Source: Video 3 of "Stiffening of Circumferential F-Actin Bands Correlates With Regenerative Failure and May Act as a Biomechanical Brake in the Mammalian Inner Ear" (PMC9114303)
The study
The authors compare the mechanics of the sensory epithelium of the utricle, a balance organ of the inner ear, in mice and chickens, and test what F-actin and actomyosin contractility do in its supporting cells, which surround the sensory hair cells.

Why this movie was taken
To follow live the effect of blebbistatin, an inhibitor of non-muscle myosin II. Two explanted utricles from newly hatched (P0) chickens were imaged at the same time in a divided chamber. Left panel: DMSO vehicle control. Right panel: 50 µM blebbistatin. Both were added just before imaging began. Utricles were labelled with SiR-actin (live F-actin probe) and FM1-43FX (labels hair cells). Only red is shown; the file does not say whether it is SiR-actin alone or includes FM1-43FX. Confocal z-stacks of the epithelial surface were taken every 10 min for 9 h; the printed clock runs from 00:00 to 09:00 h:m. Scale bar 10 µm.

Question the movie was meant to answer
Do the outlines of supporting cell surfaces differ over time between the two conditions, and if so when, where and how?

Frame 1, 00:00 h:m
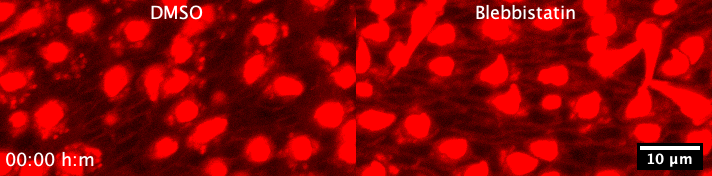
The chicken utricle's sensory epithelium is a mosaic of hair cells, which convert head motion into nerve signals, each separated from the next by supporting cells. Supporting cells seal the surface through apical junctions lined by a belt of F-actin. In other epithelia, non-muscle myosin II pulls on such belts and balances tension between neighbours, which sets the shape of each cell surface. In birds these belts are known to stay thin, whereas in mice they thicken greatly as the animal matures, and bird supporting cells can replace lost hair cells. Blebbistatin blocks myosin II while leaving actin filaments available, so it tests how far contractility maintains these outlines.

At time zero both epithelia are intact, with hair cells standing as saturated islands about 4–5 µm across, from actin-rich apices and bundles, FM1-43FX, or both. Supporting cells fill the darker ground between them, and their borders show only as faint, thin lines, seemingly drawn out along one direction in each explant. The bright tapering strands joining some hair cells in the blebbistatin explant are probably hair bundles tilted or stuck together; present already at the start, they are unlikely to be a drug effect. Neither explant yet shows a myosin-dependent difference, so this is the baseline.

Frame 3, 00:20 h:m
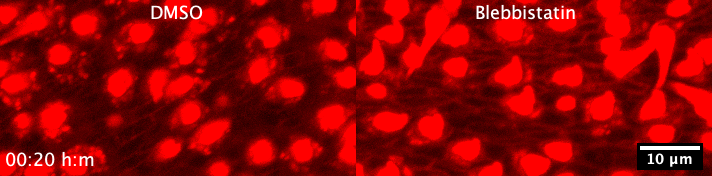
Supporting cells hold their surface shapes in both explants through the first 20 min. Their borders remain faint, thin and drawn out between the hair cells, with no clear rounding, widening or rearrangement under blebbistatin. In other cells blebbistatin can inhibit myosin II within minutes, so either the drug has not yet acted fully here or outlines relax slowly after tension falls, because junctions and the actin belt must remodel first. These frames cannot separate the two. The hair cells of the treated explant shift together by about 2 µm while keeping their spacing, which fits drift of the whole tissue rather than cells migrating.

One local change stands out among the joined hair cells of the treated explant: a tapering process lets go of the strand it touched by 10 min, and the gap widens by 20 min. This supports the idea of stuck hair bundles coming apart, probably mechanically; a single event gives no reason to credit myosin inhibition.

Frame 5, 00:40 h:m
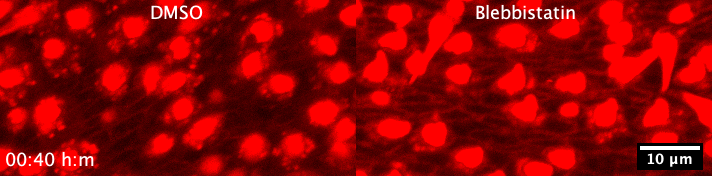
Supporting cells in both explants still keep their surface mosaic at 40 min. Their borders stay faint, thin and drawn out between the hair cells, running obliquely in DMSO and slightly wavy under blebbistatin, much as before. If myosin II is already inhibited, losing its pull has not yet let these outlines relax visibly, but borders this dim could hide a small change. Hair cells keep their arrangement while shifting together by about 1 µm; the treated field moves one way and then back, which strengthens the case for explant drift.

Among the joined hair cells of the treated explant, a second contact opens. The tip of the tapering strand narrows to a fine neck against its neighbour by 30 min and is about 1 µm clear by 40 min, while the gap to the process freed earlier widens. The bodies barely change spacing, so the tips themselves are withdrawing, probably as stuck bundles recoil or tilt. No such stuck group is available to compare in DMSO, so a drug effect cannot be judged.

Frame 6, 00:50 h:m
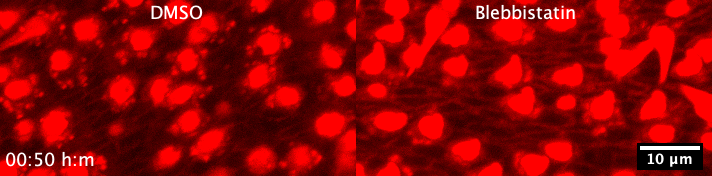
Supporting cells still hold their outlines at 50 min, with or without myosin inhibitor. Their borders stay faint and drawn out along the same direction in each explant, with no clear widening, rounding or change of neighbours under blebbistatin. If the drug is already acting, the actin belts and junctions can keep these shapes for now without full contractile pull.

The main change is passive. Hair cells of the DMSO explant move together by a little over 2 µm, while those of the treated explant move about 1 µm in roughly the opposite direction, each group keeping its spacing. Each explant is therefore probably settling or drifting independently, and the larger shift in the control argues against a drug effect.

Around the control hair cells, small bright spots shift slightly relative to the cell bodies. They may be vesicles or surface protrusions, but one interval cannot tell movement from focus. The freed bundle tips ease a little farther back, by about 0.2–0.3 µm, so their recoil is slowing but not clearly over.

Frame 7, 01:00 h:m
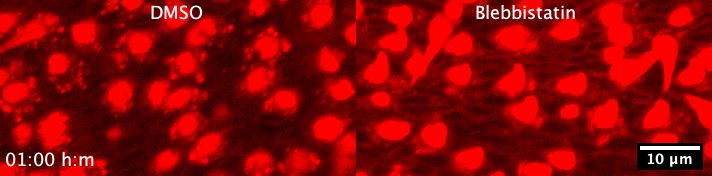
Supporting cells in both explants still keep their outlines at one hour. Under blebbistatin their borders remain thin, slightly wavy and drawn out between the hair cells, and look no wider or rounder than 10 min ago. Some borders stand out a little more clearly, but focus could explain that. Either myosin II is not yet fully inhibited, or junctions and actin belts are holding the shapes while tension falls.

The hair cells of the treated explant move together by about 1.5 µm, and those of the control by a little over 0.5 µm, both keeping their spacing. The treated explant now moves farther, the reverse of the last interval, so the amount of drift does not follow the drug.

The freed bundle tip travels with its neighbour while their gap creeps open by another 0.2 µm or so, to about 1.5 µm. Such slow, continued withdrawal fits a bundle creeping back or tilting better than a single elastic snap. In the control, small bright spots still cluster around the same hair cells, suggesting vesicles or surface protrusions associated with those cells rather than loose debris; several treated hair cells carry fewer spots of the same kind.

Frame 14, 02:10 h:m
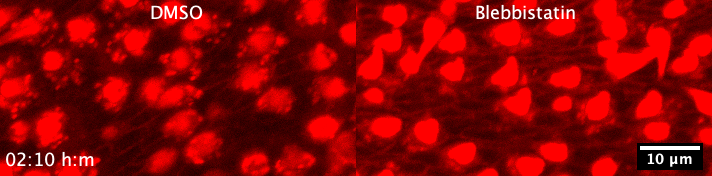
Supporting cells still keep their drawn-out surface outlines at 02:10, over two hours into the blebbistatin treatment. Their borders remain thin and run obliquely in DMSO and slightly wavily under the drug, with no convincing widening, rounding or exchange of neighbours. Hair cell spacing is also unchanged within a few percent in both explants, so the sheet itself is not yet expanding. Slow drug action looks less likely, though nothing here reports myosin activity. Junctions and actin belts are probably holding these shapes, or any relaxation is too small to see in borders this faint.

The freed bundle keeps withdrawing. Its gap widens steadily from about 1.5 µm at 01:00 to about 2.5 µm by 02:00, then stops, while the strand itself shortens by roughly 1 µm. The process that let go first has drawn back about 5 µm from the strand. Both are probably still tilting or retracting, without a control to compare.

Several DMSO hair cell bodies become mottled, while treated bodies stay evenly bright, although several of those also carry a fringe of spots. This may be label gathering in vesicles or surface protrusions, but a shift in focus could also explain it.

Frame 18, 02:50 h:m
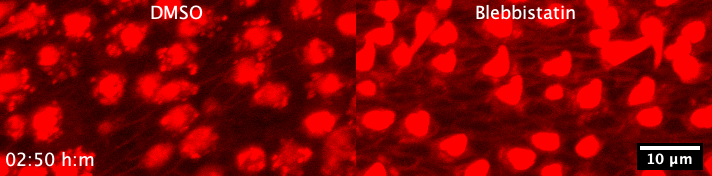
Supporting cells keep their surface mosaic in both explants to 02:50. Their borders remain thin and drawn out. The darker patches between them look slightly clearer under blebbistatin, but hair cell spacing has not changed, so there is no sign that the sheet has widened; lost tension is still absorbed, or its effect is too small to resolve.

One body in the treated explant moves independently of the hair cells. The freed process at the edge of the field, which has been drawing back since it let go at the start, gives way between 02:20 and 02:30 to a rounded body about 5 µm across, sitting where its tip was. That body then advances toward nearby hair cells, touching a joined pair by 02:40 and pressing against it by 02:50. The place and timing suggest the same hair bundle or cell top, now tilted or rounded up, rather than a new arrival such as a macrophage, though its base lies outside the field and blame on the drug would be a guess.

The freed bundle tip of the strand stays a little over 2 µm from its former partner, so withdrawal has paused. Spots persist around control hair cells throughout, making a brief focus shift less likely.

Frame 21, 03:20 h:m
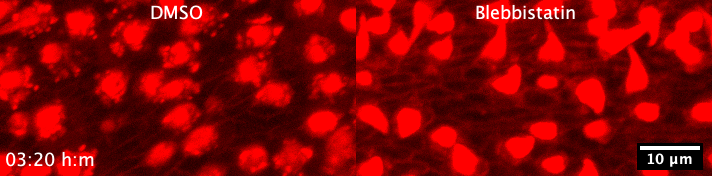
In the blebbistatin explant, several hair cells now change profile independently, most likely because their hair bundles are tilting over the surface. One lengthens by about 2.5 µm between 03:10 and 03:20, its base staying put while a narrow tip reaches the joined strand. Two others draw out more gradually from 03:00, and another forms an oppositely directed point by 03:00 that is blunter by 03:20. These differing directions and times argue against whole-explant drift.

The spotted fringes of the treated hair cells fade over the same half hour, to less than half their earlier number, and the cells begin to move apart, by about 3% on average. Control hair cells keep their shapes, spots and spacing, so all three changes may follow the drug. In frog hair cells, blebbistatin cut bundle stiffness to about a third within an hour (PMC12133660), so softened bundles are plausible here. A change in the imaged depth could contribute, because background haze falls in the treated explant too; blebbistatin phototoxicity or mechanical disturbance are alternatives. The body pressing on its neighbours still looks like another bundle.

Supporting cell borders remain thin and drawn out in both explants, without clear neighbour exchange, so hair cells are changing more visibly than the supporting mosaic.

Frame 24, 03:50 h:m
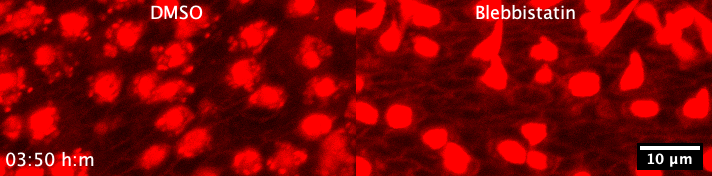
The treated epithelium is spreading. Hair cells of the blebbistatin explant, which kept their spacing until 02:50, now stand about 7% farther apart by 03:50, mainly across the direction of the drawn-out borders, while control spacing stays the same. Loss of myosin tension could let the supporting cells between them widen, although tilting hair cell tops add error to this measure. Supporting cell borders are still thin; some dark patches look rounder under the drug, but exchange of neighbours is not resolved.

At least one treated hair cell appears to be leaving its place or losing its bundle. Beneath a larger hair cell, one bright body dims while moving a few micrometres by 03:40, and it is nearly gone by 03:50. Neighbours stay bright, so a whole-field focus change cannot explain it. Extrusion, sinking, detachment of the bundle or engulfment by supporting cells could.

Other hair cells are still being reshaped one by one. Several lose their points, while another turns its point and touches a neighbour by 03:50, and a different body closes progressively on its neighbour, moving about 3 µm. Control hair cells keep their shapes and spotted fringes, consistent with a drug effect, but 50 µM blebbistatin can itself injure cells imaged with blue light (PMC4886532).

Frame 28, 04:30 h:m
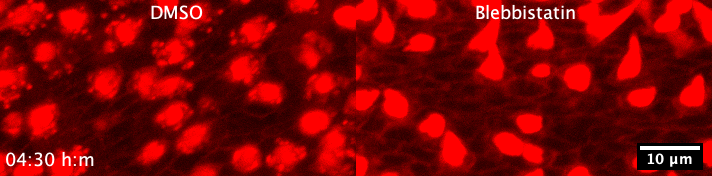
Hair cells of the blebbistatin explant keep changing one by one. The process hanging from the joined group loses signal progressively from 04:00, leaving a faint, diffuse remnant by 04:30, while the pointed hair cells beside it stay saturated. A bundle tilting out of the imaged depth, or losing label as it degenerates, would explain this better than simple shortening. Another hair cell trades its smooth oval for a one-sided point by 04:00, and a broad one rounds up.

A nearly touching pair also separates: the smaller member loses its upward point and the larger draws up into one, opening the gap to about 2 µm, mostly after 04:20. Control hair cells again only drift together and keep their spotted fringes, so a drug effect on bundle or apical support remains plausible, with phototoxicity still possible.

The treated hair cells stop moving apart in this interval, keeping the extra 7% of spacing they gained, so the first spreading has paused. Treated supporting cell borders stay thin. A rounded outline, about 7 by 3.5 µm, stands out below one hair cell and holds its place among the same neighbours, with no clear neighbour exchange.

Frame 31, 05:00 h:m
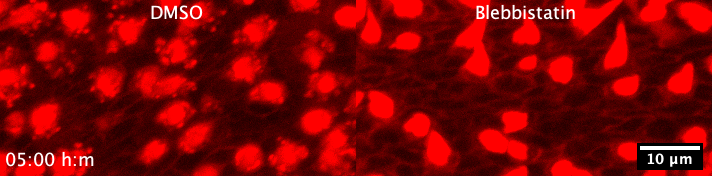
Supporting cells of the blebbistatin explant now show rounded outlines that last. The clearest is the ring beneath a joined pair of hair cells, about 7 by 3.7 µm, which travels with the tissue to 05:00. The same cell surface can be followed back as a slightly narrower dark oval since about 02:10, outlined all round by 03:50, so it is a lasting cell border and not flicker, and its change has been gradual. It could be a supporting cell surface relaxing as myosin tension falls, or the rim of a hair cell whose label is weak. A fainter curved border beneath one DMSO hair cell advises against crediting the drug from one outline, and neighbour exchange remains unresolved.

Hair cell reshaping has mostly slowed. Pointed treated cells keep their tips while moving together by about 2.5 µm, which is mostly explant drift; one broad cell tapers at its base, and another keeps a short lateral point. The remnant of the hanging process fades further, consistent with continued label loss or sinking. Control hair cells keep their spotted fringes and shift only slightly.

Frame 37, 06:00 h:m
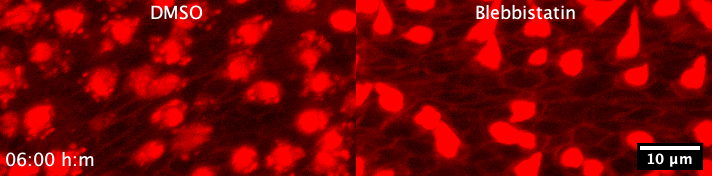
Supporting cells of the blebbistatin explant show more closed, rounded borders by 06:00, with several oval outlines between hair cells where earlier borders looked like nearly parallel lines. The ring beneath the joined pair lasts the whole hour at about 7 µm long, so it is a stable surface that is no longer expanding. DMSO borders stay thin, oblique and drawn out. This fits loss of myosin II tension slowly letting supporting cell surfaces relax, although better focus on the junctions would also make the outlines clearer, and some may be rims of weakly labelled hair cells. Neighbour exchange is still not resolved.

Most treated hair cells keep their points while drifting together by about 2 µm. In two touching clusters, the bodies press closer and lose their visible gaps, probably as bundles or apices lean together.

One control hair cell dims and spreads steadily from 05:20, perhaps sinking or losing label, so hair cell change is not exclusive to the drug.

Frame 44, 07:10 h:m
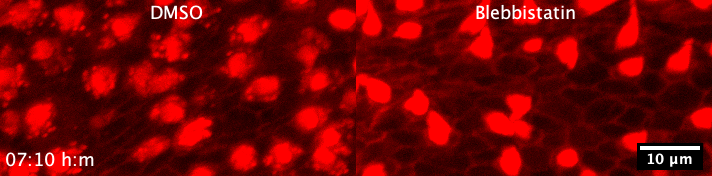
Supporting cells under blebbistatin now open into broader, more polygonal surfaces, the clearest difference from control so far. Near the hair cells at the explant's far side, the same surfaces can be followed through the interval: one broadens from about 2.7 to 4 µm across its short axis, mostly after 06:40, and a spindle-shaped neighbour shortens and fattens toward a diamond. They keep the same neighbours, so in this patch the change is of shape, not exchange. Treated hair cells also move apart again, from about 9% to 12% above their early spacing, while control spacing is unchanged and DMSO borders stay thin and oblique. Losing myosin II pull probably lets drawn-out surfaces relax toward more equal-sided shapes while junctions keep the sheet sealed. Better junction focus may exaggerate the contrast but would not move cells apart.

One treated hair cell's pointed tip necks from about 06:50 and is a small, dimmer knob by 07:10, perhaps a bundle tilting or shedding its end. Two clustered bodies close their remaining gap.

A diffuse control hair cell turns compact and saturated by 06:20, while another grows blurrier, so dimming in controls may partly reflect depth rather than loss.

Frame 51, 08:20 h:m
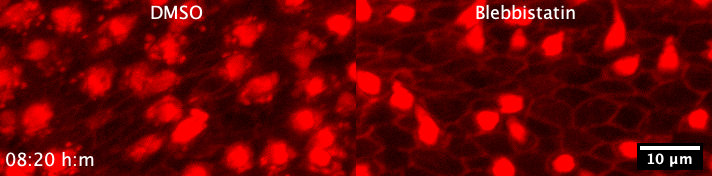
Supporting cells under blebbistatin have become a clearer polygonal mosaic, with many closed outlines about 5–8 µm long, sharpening mainly by 08:00 and then holding. Control borders stay fainter and mostly oblique. In the patch near the explant's far side, one surface swells to about 6 µm across its short axis around 07:40 and settles back to nearly 5 µm by 08:10, while the diamond-shaped one beside it widens to just over 4 µm. Neighbours there stay the same, and treated hair cells end about 15% farther apart than before 03:00. This strengthens the case that supporting cell surfaces relax slowly when myosin II no longer pulls, with junctions still sealing the sheet. The response is patchy: some slender surfaces between broad ones stay narrow, and borders toward the other side of the treated explant remain more drawn out. Sharper junction focus may still add to the contrast.

The treated hair cell trio comes apart: one member separates by about 07:40, another by 08:00, leaving three compact bodies, so their closeness was reversible leaning or overlap. One joined cell's tapering tip dims from 07:40 to a faint remnant, probably a bundle tilting out of depth or losing label. Beside its partner, a small ring about 3 µm across emerges and lasts, perhaps a small apical surface.

Control hair cells keep their spotted fringes.

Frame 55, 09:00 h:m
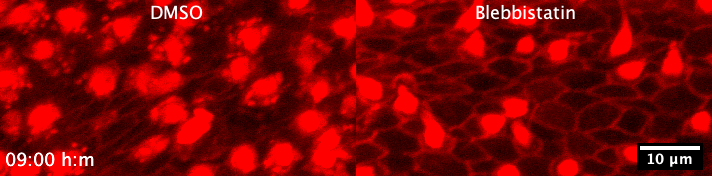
Supporting cells under blebbistatin have largely settled into their new polygonal mosaic. The broad outlines near the explant's far side keep their widths, at about 4.5 µm for two followed surfaces, and their shared corners to 09:00 as the tissue drifts about 1 µm, mostly by 08:30, so these are stable surfaces rather than flicker. Control borders remain thin and oblique. Both explants brighten abruptly at 09:00, so the crisper final borders need not mean more F-actin.

Over nine hours the treated sheet changed in two steps. Its hair cells first moved apart by about 7% between 02:50 and 03:50; after a near-plateau, a second spreading from about 06:00 accompanied the visible opening of supporting cell surfaces and brought the total to about 17%. Control spacing stayed within about 2%. Loss of myosin II pull probably lets surfaces relax slowly while junctions preserve the sheet. In the patch that can be followed, neighbours are kept.

Treated hair cells still adjust locally. One small cell loses its dim knob and looks rounder by 08:50, probably as its bundle tilts or sheds its tip. Two of the separated trio only seem to touch at 09:00, as the brightening fills the dim gap between them. The small ring persists, while pointed cells nearby barely change.

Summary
The utricle's supporting cells seal the surface around the hair cells, and actin belts at their junctions carry tension generated by myosin II. For nearly three hours both explants kept thin, drawn-out borders and steady hair cell spacing. Under blebbistatin the sheet then spread in two steps. Hair cells moved apart by about 7% between 02:50 and 03:50, held nearly steady until about 06:00, and spread again to about 17% by 09:00. Control spacing stayed within about 2%.

Supporting cell surfaces followed. A rounded outline was complete by 03:50 and more appeared by 06:00. Between 06:40 and 08:00, broad polygons about 5–8 µm long opened and then lasted to 09:00. Two surfaces that can be followed widened from about 2.5 to 4.5 µm across their short axes while keeping their neighbours. The sheet showed no visible gaps, so belts and junctions probably yield without breaking once contractile pull is lost.

Treated hair cells also changed individually, mainly between 03:00 and 04:30, as points formed, turned or faded, probably tilting bundles, and their spotted fringes largely disappeared. Control hair cells mostly kept their profiles and fringes.

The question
The outlines do differ. Supporting cell surfaces under blebbistatin become broader, rounder and more polygonal than in DMSO. Spreading of the sheet begins around 03:00, single rounded outlines show by about 04:00, and the mosaic is clearly different from 07:10 to 09:00. The response is patchy, strongest between hair cells toward the treated explant's far side, where it is a change of shape rather than of neighbours. Frames at 00:00, 01:00 and 02:10 show drawn-out borders in both explants; 06:00, 07:10 and 09:00 show the divergence. Sharper junctions and falling haze exaggerate the contrast, but focus alone would not move hair cells apart. Faint control borders, one explant per condition and no myosin readout leave cause and size of effect unsettled, and neighbour exchange outside the followed patch is unknown.

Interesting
Treated hair cells spread more across the original direction of the drawn-out borders (roughly 20–25%) than along it (roughly 10–15%). The treated field also drifted about 12 µm that way between 01:30 and 08:00, as if tissue outside it were expanding too. The resting epithelium may hold anisotropic tension that resists widening. Moderate confidence, since only a handful of cells could be followed and tilting bundles shift their apparent centres. Test by laser-cutting junctions in both directions and tracking every cell with a membrane label.

Spots fringe hair cells in both explants at first, fewer in the treated one. The treated fringes fade mainly between 02:50 and 03:50, while control fringes persist. Spots could be vesicles or blebs, so myosin loss might remove them. Low to moderate confidence, because haze fell at the same time and the imaged depth may have changed. Test with separate FM1-43FX and SiR-actin channels and full z-stacks.

The fading fringes, tilting points and first spreading all begin around 03:00, hours before the mosaic clearly broadens. In frog hair cells blebbistatin softens hair bundles within an hour (PMC12133660), so myosin II may support bundles directly. Phototoxicity is a real rival: cells in 50 µM blebbistatin imaged every 10 min with blue light rounded up and died within hours (PMC4886532). Low to moderate confidence. Test with inactive blebbistatin enantiomer, a light-stable inhibitor such as para-nitroblebbistatin, and bundle labelling.

